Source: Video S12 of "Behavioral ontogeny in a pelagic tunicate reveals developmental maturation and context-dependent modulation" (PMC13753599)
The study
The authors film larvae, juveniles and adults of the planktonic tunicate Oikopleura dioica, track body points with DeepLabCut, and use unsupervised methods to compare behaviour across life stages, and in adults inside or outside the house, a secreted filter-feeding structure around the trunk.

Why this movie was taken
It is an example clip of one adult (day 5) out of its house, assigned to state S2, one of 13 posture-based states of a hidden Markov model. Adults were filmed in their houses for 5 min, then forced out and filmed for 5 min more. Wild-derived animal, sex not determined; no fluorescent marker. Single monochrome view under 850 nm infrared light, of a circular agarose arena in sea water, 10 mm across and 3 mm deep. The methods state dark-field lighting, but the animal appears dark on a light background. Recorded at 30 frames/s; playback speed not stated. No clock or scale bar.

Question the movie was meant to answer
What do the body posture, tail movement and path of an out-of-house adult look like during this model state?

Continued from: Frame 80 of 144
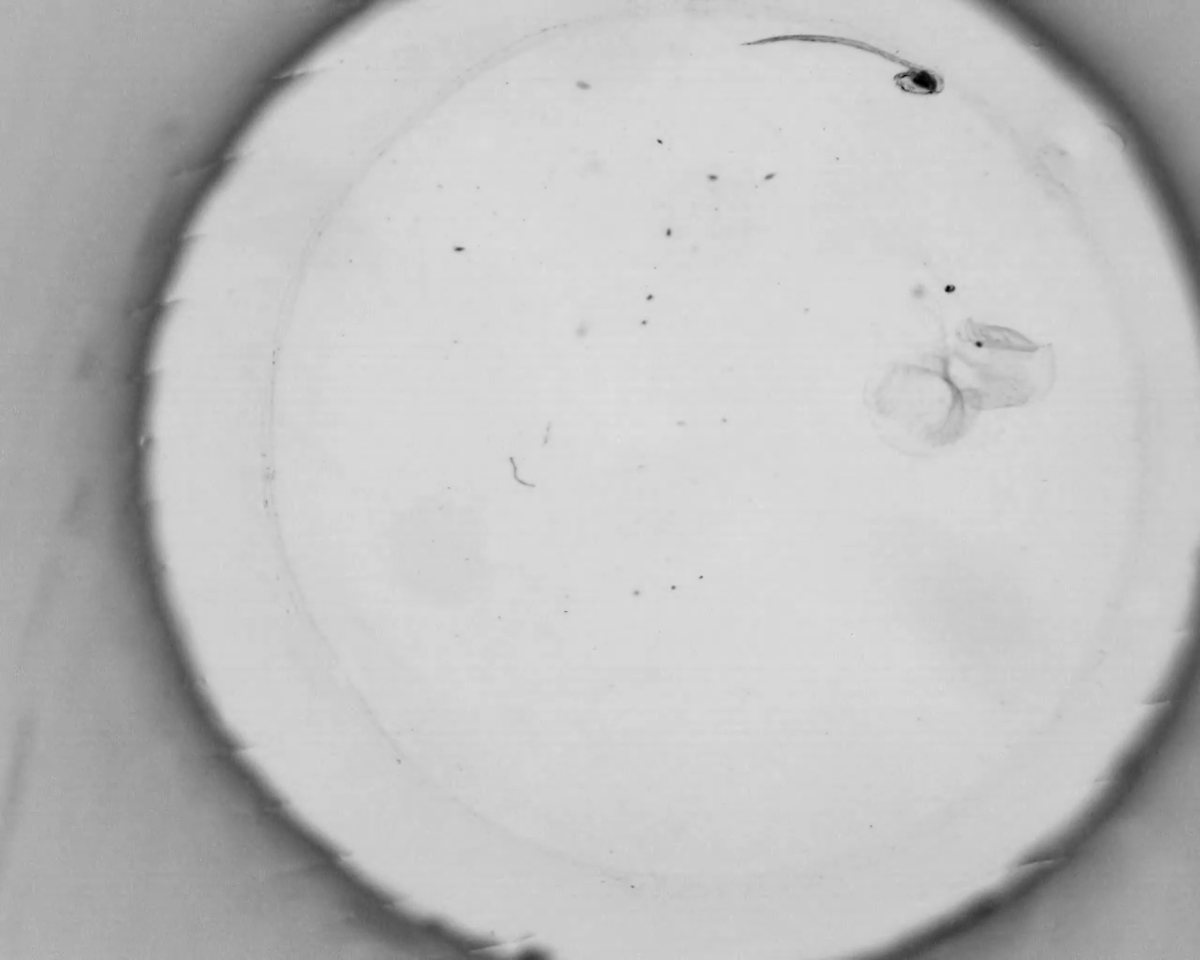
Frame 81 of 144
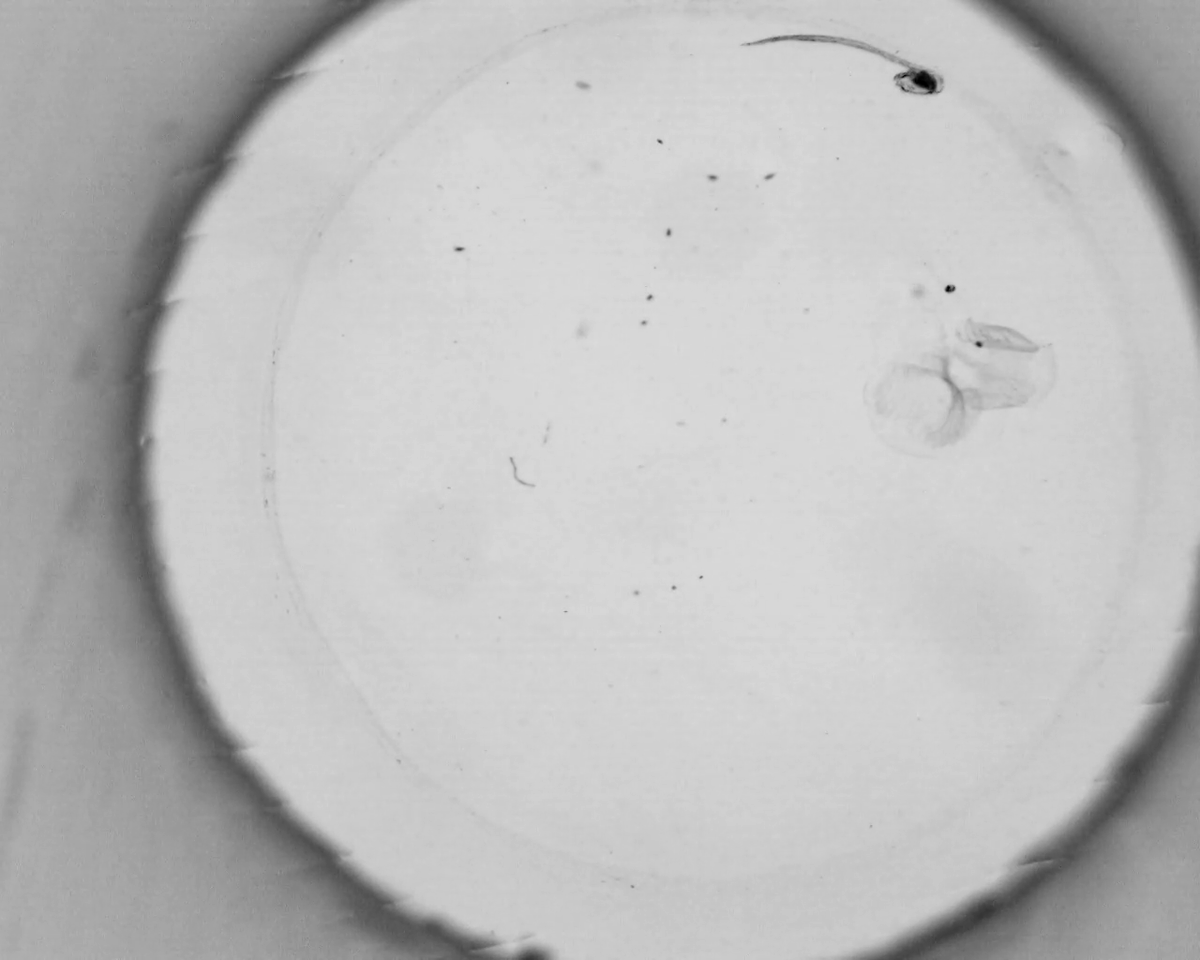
The adult stays in its second pause, with no visible change over this single frame, about 0.03 s if playback is real time. Trunk, arched tail and tail tip keep their positions, and no bend starts at the tail base, so the caudal motor circuit shows no sign of launching a new bout. The first pause ended with a large displacement within a few frames, so even the opening of a similar turn might be missed in one frame, but nothing here hints at it.

The particles also hold their places, which agrees with an animal driving no detectable current. The probable house shows its faint walls a little more clearly, but its outline and folds have not moved, so this is most likely an image-compression refresh rather than swelling or a change in the house. The interval cannot separate weak steady muscle tone from a passive resting curve as the cause of the arch.

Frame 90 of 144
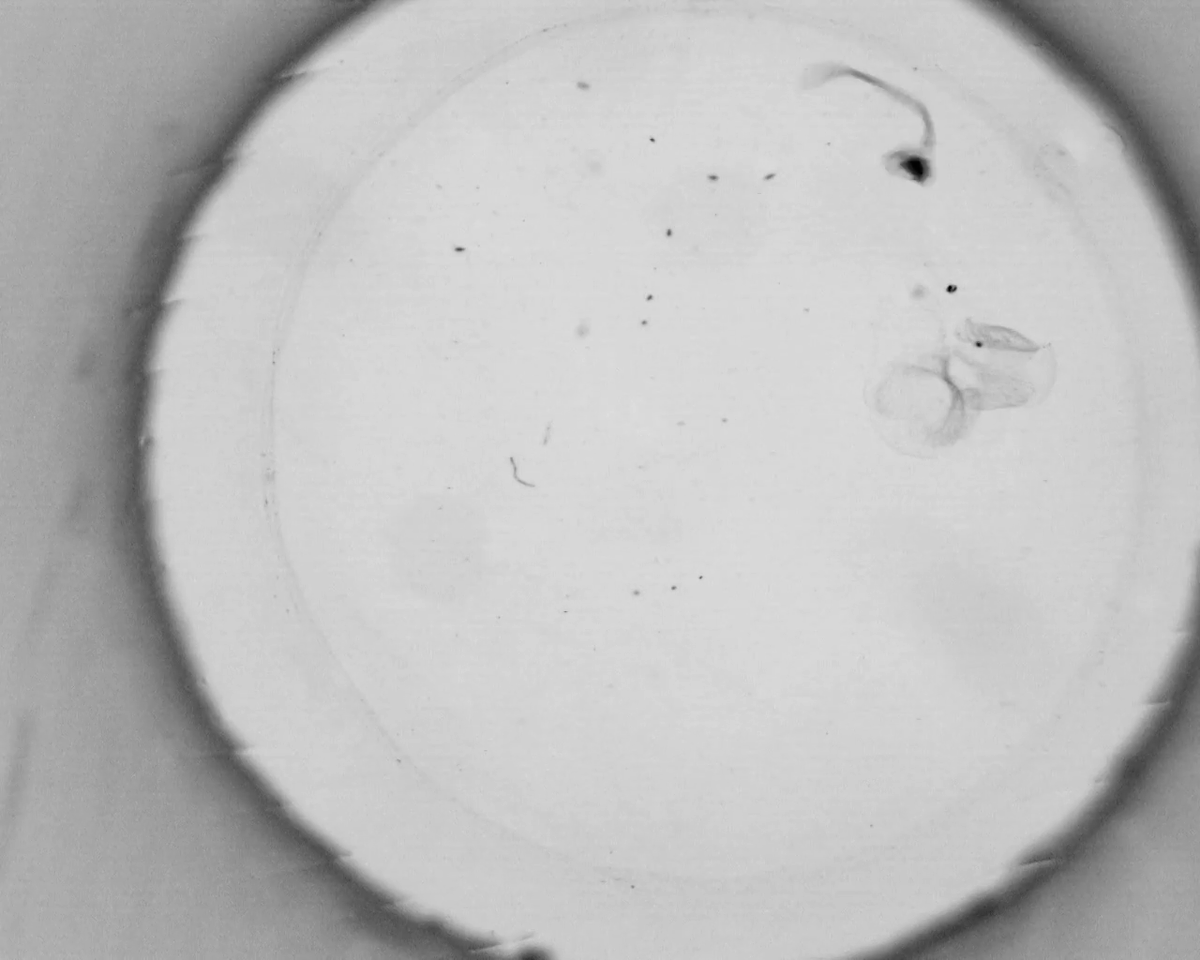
The adult ends its second pause, about 1.4 s long at real-time playback, and starts beating its tail. Trunk and arched tail stay still through frame 84. One frame later the arch has deepened and the tip is blurred by its speed. By frame 86 the tail bows the opposite way, by frame 87 it is S-shaped, and it is hooked near its base at frame 88, bowed back again at 89 and flipped once more by frame 90.

The S-shape holds two opposite bends at once, as in the first dash, a sign of a wave along the tail, probably from the caudal motor circuit alternating the two muscle bands with a delay toward the tip. With reversals within single frames, whole beats may be missed at this frame rate.

The first strokes mostly rock the trunk, by up to about 0.5 mm per frame with little net travel. Between frames 89 and 90 it jumps about 0.7 mm inward, near 20 mm/s, like the first dash. Its paler end points sideways to that jump, so part may be recoil or turning. One particle shifts by about 0.07 mm, probably in the current from the tail.

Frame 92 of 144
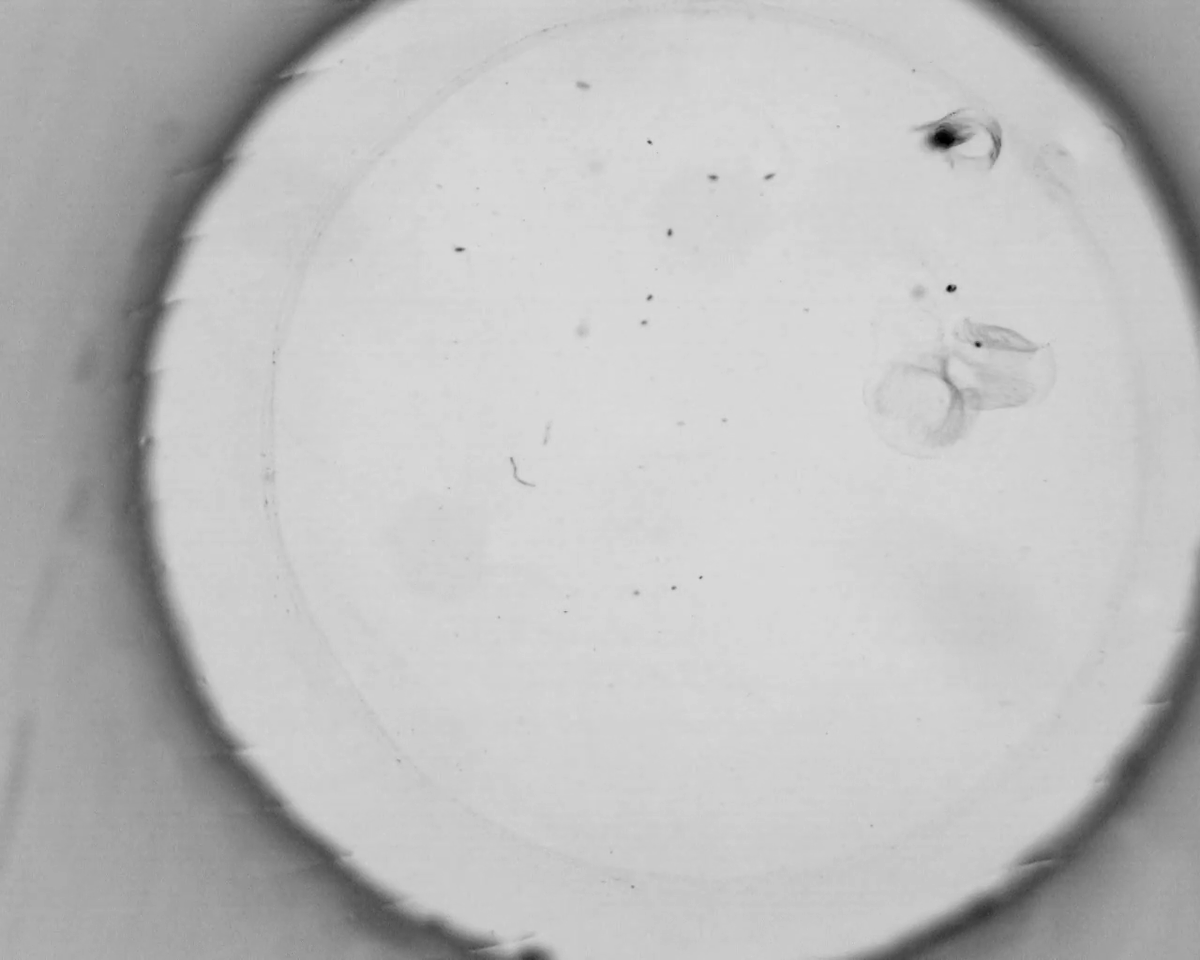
The adult now turns its second bout into a tight, coiling turn instead of a straight dash. Between frames 90 and 91 the trunk pivots almost in place, by roughly a quarter turn or more, while the extended tail bends into a hook. By frame 92 the trunk has moved about 0.3 mm back toward the arena edge, slower than the previous jump and undoing part of it, and the tail has closed into a blurred loop beside the trunk.

Motor neurons are probably driving one muscle band strongly along much of the tail, bending the notochord so that water resistance rotates the body more than it propels it. The trunk may also be rolling, so part of the loop's tightness could be foreshortening.

The loop resembles the one at frame 38, but here it accompanies clear reorientation, which makes turning a more likely role for such coils. One nearby particle shifts by roughly 0.04 mm, probably in the tail's current, while the probable house stays put.

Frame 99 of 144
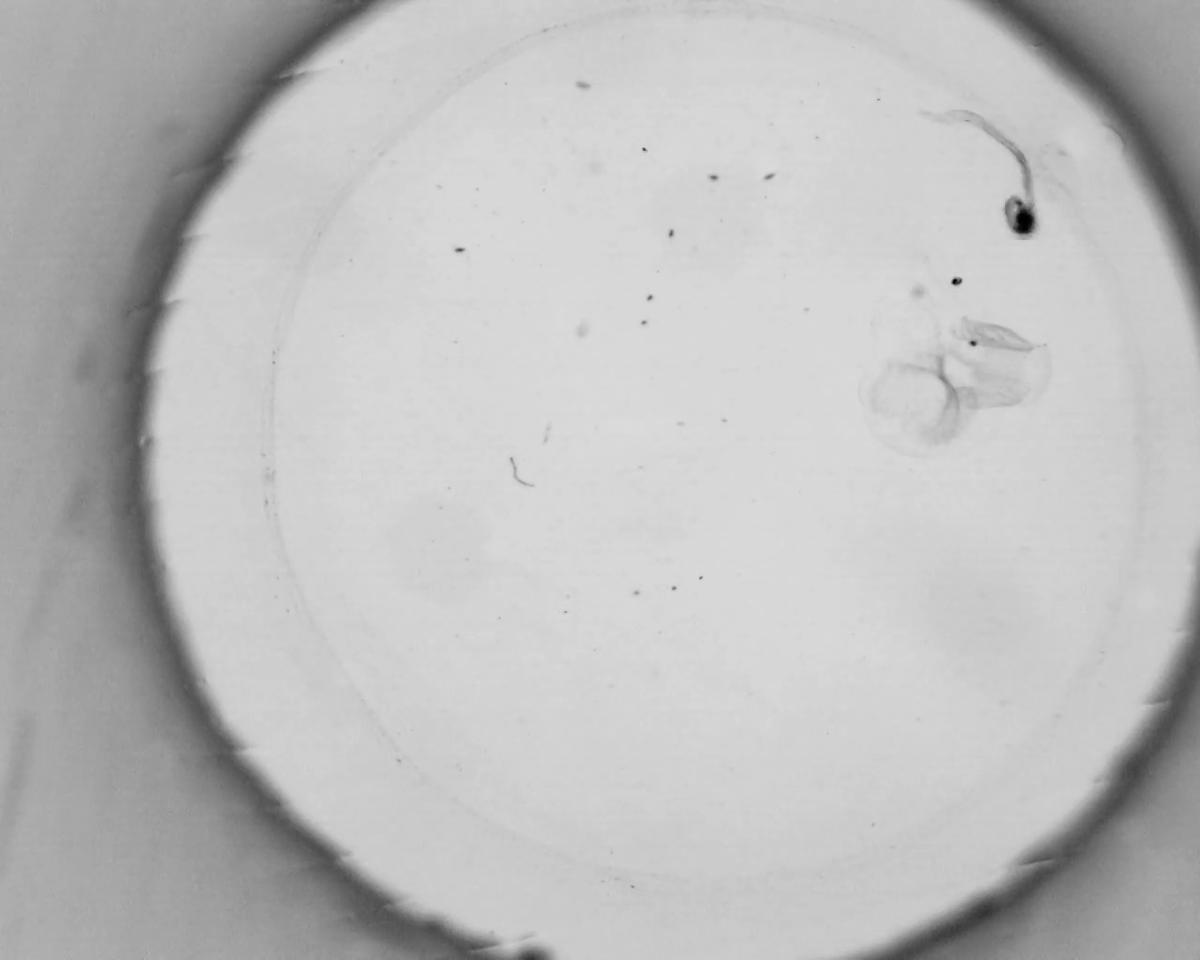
The adult leaves its coiling turn in a single burst, then brakes with a smaller stroke. Between frames 92 and 93 the loop opens into a trailing S-shape and the trunk jumps about 0.8 mm along the arena edge toward the probable house, near 25 mm/s if playback is real time. It is nearly stopped by frame 95, its tail almost straight. The coil therefore probably both redirects the body and prepares a power stroke, as the opposite muscle band and the notochord's recoil sweep the tail open.

By frame 97 the tail has hooked sharply near its base, and the trunk rocks back about 0.2 mm before returning by frame 99. That suggests mainly one-sided drive, rotating the body with little net thrust.

The darker gut-and-gonad end leads, with the paler end near the tail base, which supports a forward-folded tail. The probable house and a particle beside it drift by under 0.1 mm in different directions, probably stirred by the wake.

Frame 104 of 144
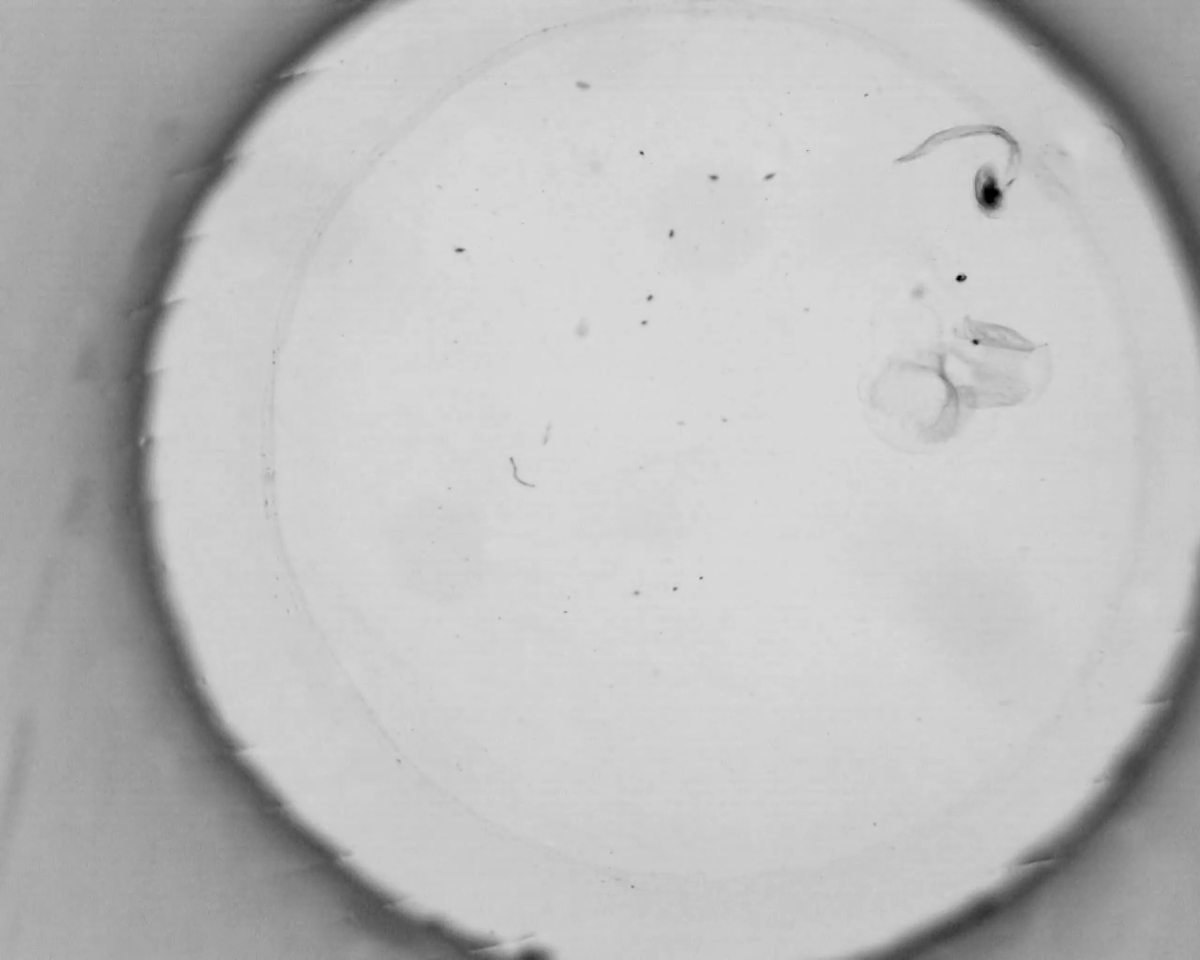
The adult has not finished its second bout: it beats its tail nearly in place, then coils again. From frame 99 to 102 the tail alternates between an arch and an almost straight line in successive frames, while the trunk rocks by only about 0.2 mm. This probably reflects rhythmic drive biased toward one muscle band, with the other band or the notochord's recoil straightening the tail. Such lopsided strokes would swing the body without carrying it far. The apparent rhythm, about 15 beats per second if playback is real time, sits at the camera's sampling limit, so the true beat could be faster.

By frame 103 the tail has closed into a loop and the trunk has jumped about 0.6 mm away from the probable house; by frame 104 the loop has opened to a hooked arch and the trunk has slipped back about 0.25 mm. That weakens my suggestion that a coil prepares a power stroke, since here the larger movement accompanies its closing. A particle near the tail tip drifts about 0.1 mm, probably in the stirred water.

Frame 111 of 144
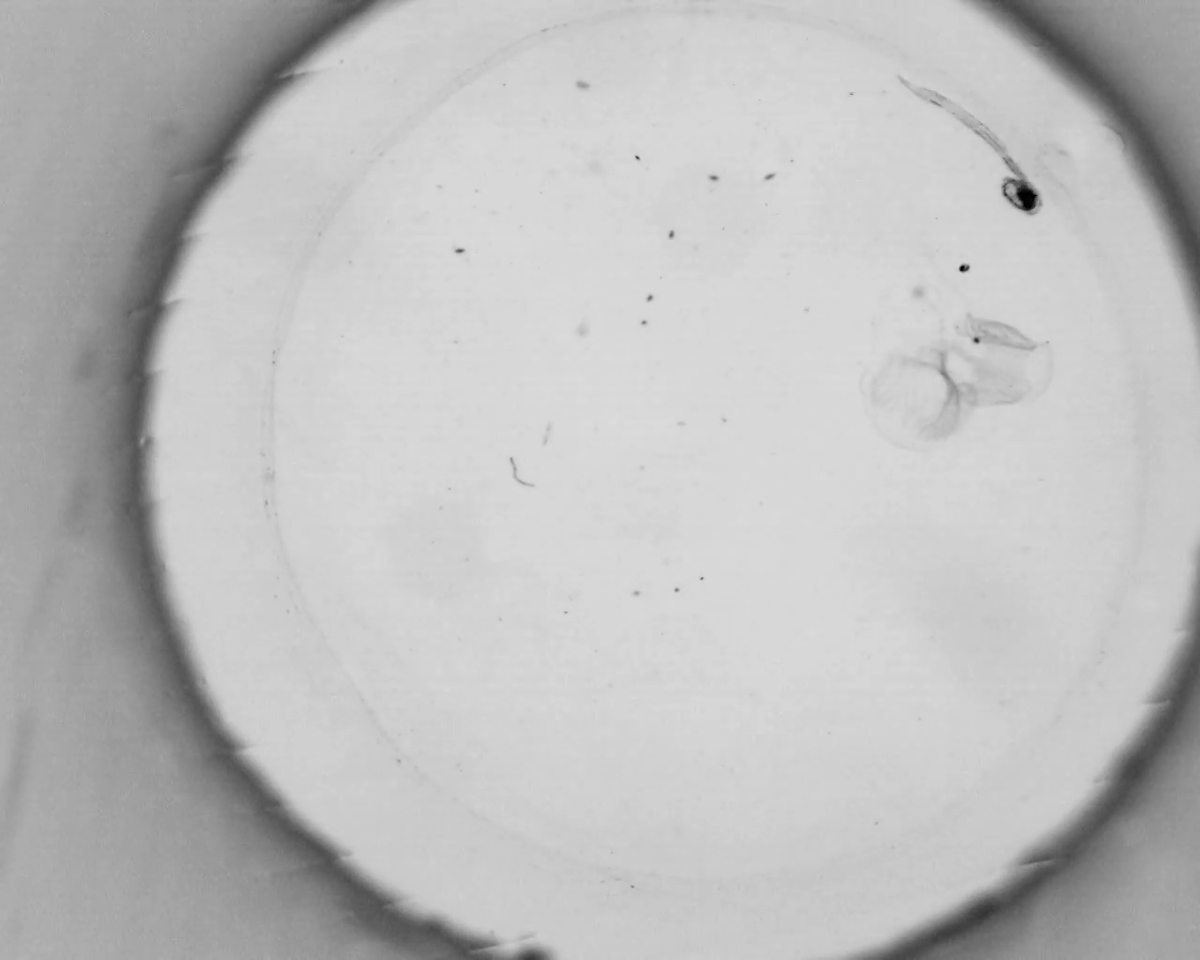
The adult's second bout is winding down: one large stroke opens the hooked tail, and the beats that follow shrink step by step until the body is almost at rest. From frame 104 to 106 the tail unfolds through a shallow S to nearly straight, while the trunk swings around by more than 80° and moves about 0.4 mm toward the arena edge with its darker gut-and-gonad end leading. By frame 107 the tail has arched again and the trunk has swung back as far, returning over half that distance.

From frame 107 to 111 the tail keeps alternating, arched at 107, nearly straight at 108, less arched at 109 and straighter again at 110. The trunk's swings shrink with it, from about 55° to 30° to little more than 10°. This is the same frame-to-frame rhythm as before the last coil, now dying away, so the motor circuit probably keeps firing in rhythm while it recruits less and less muscle. Passive ringing of the elastic notochord could add to it, though water drag should damp that quickly. The rhythm again sits at the camera's sampling limit, so its true rate is unknown.

The particle above the probable house drifts about 0.1 mm toward the animal, probably in the residual wake. One nearly still frame cannot establish a third pause.

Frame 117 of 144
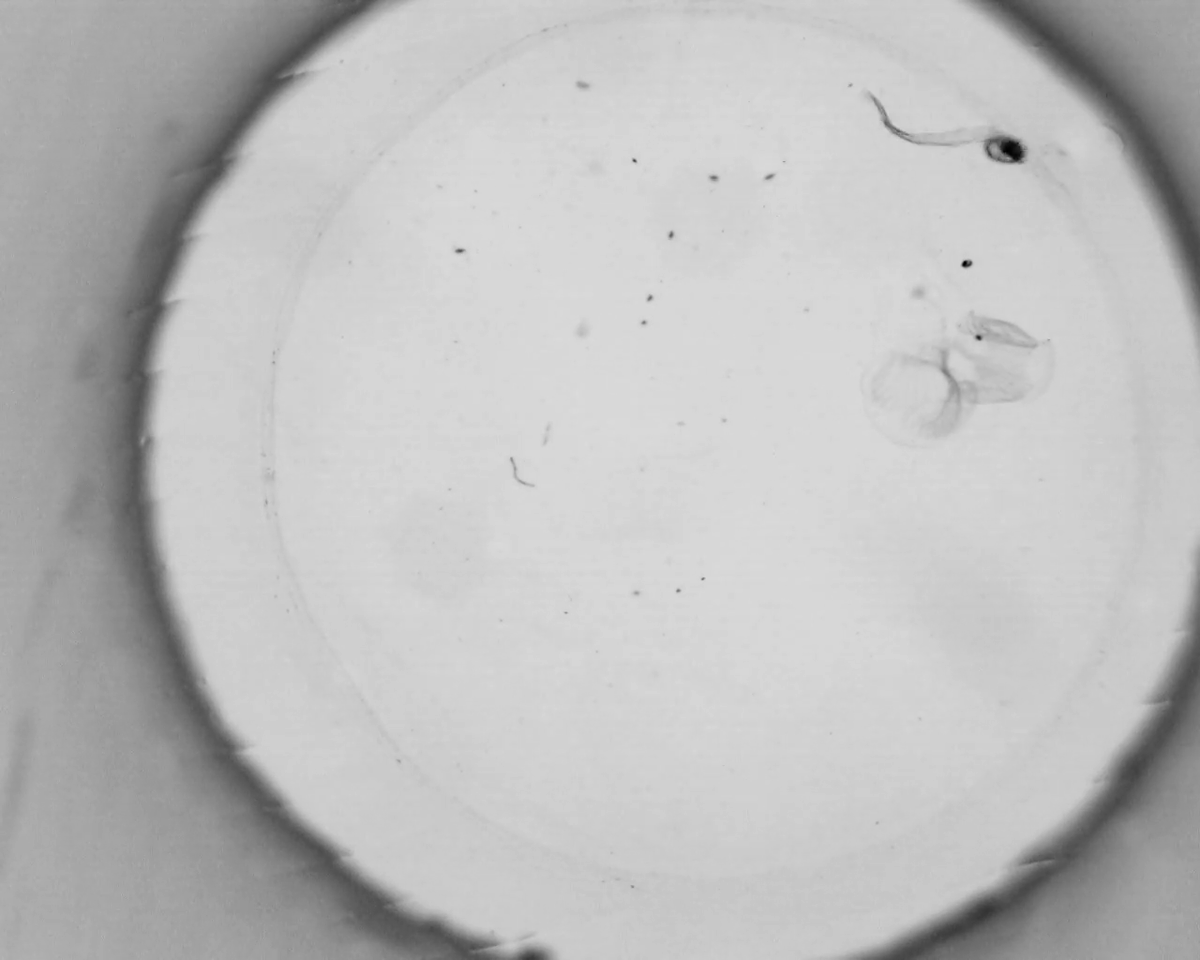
The adult rests only briefly, about 0.1 s if playback is real time, then its motor circuit fires a new coil-and-release stroke. Trunk and gently arched tail barely move through frame 114, apart from one last small rock near frame 112, so the fading beats of the last note led to a lull rather than a third long pause.

By frame 115 the tail has closed into a hook and the trunk, blurred by speed or tilting, has jumped about 0.4 mm inward. One frame later the tail has swept open and the trunk has moved back a similar distance toward the edge, but in a different direction. The inward and outward parts nearly cancel, yet the body is left about 0.3 mm farther along the edge, away from the probable house. Its heading changes by only roughly 15 to 25°, so this coil shifts the animal sideways more than it turns it.

By frame 117 the trunk advances only about 0.1 mm more, yet the bend near the tail tip deepens into a clearer S. Drive or elastic and water forces probably still act distally. The particle above the probable house drifts about 0.05 mm, as expected from a weak wake.

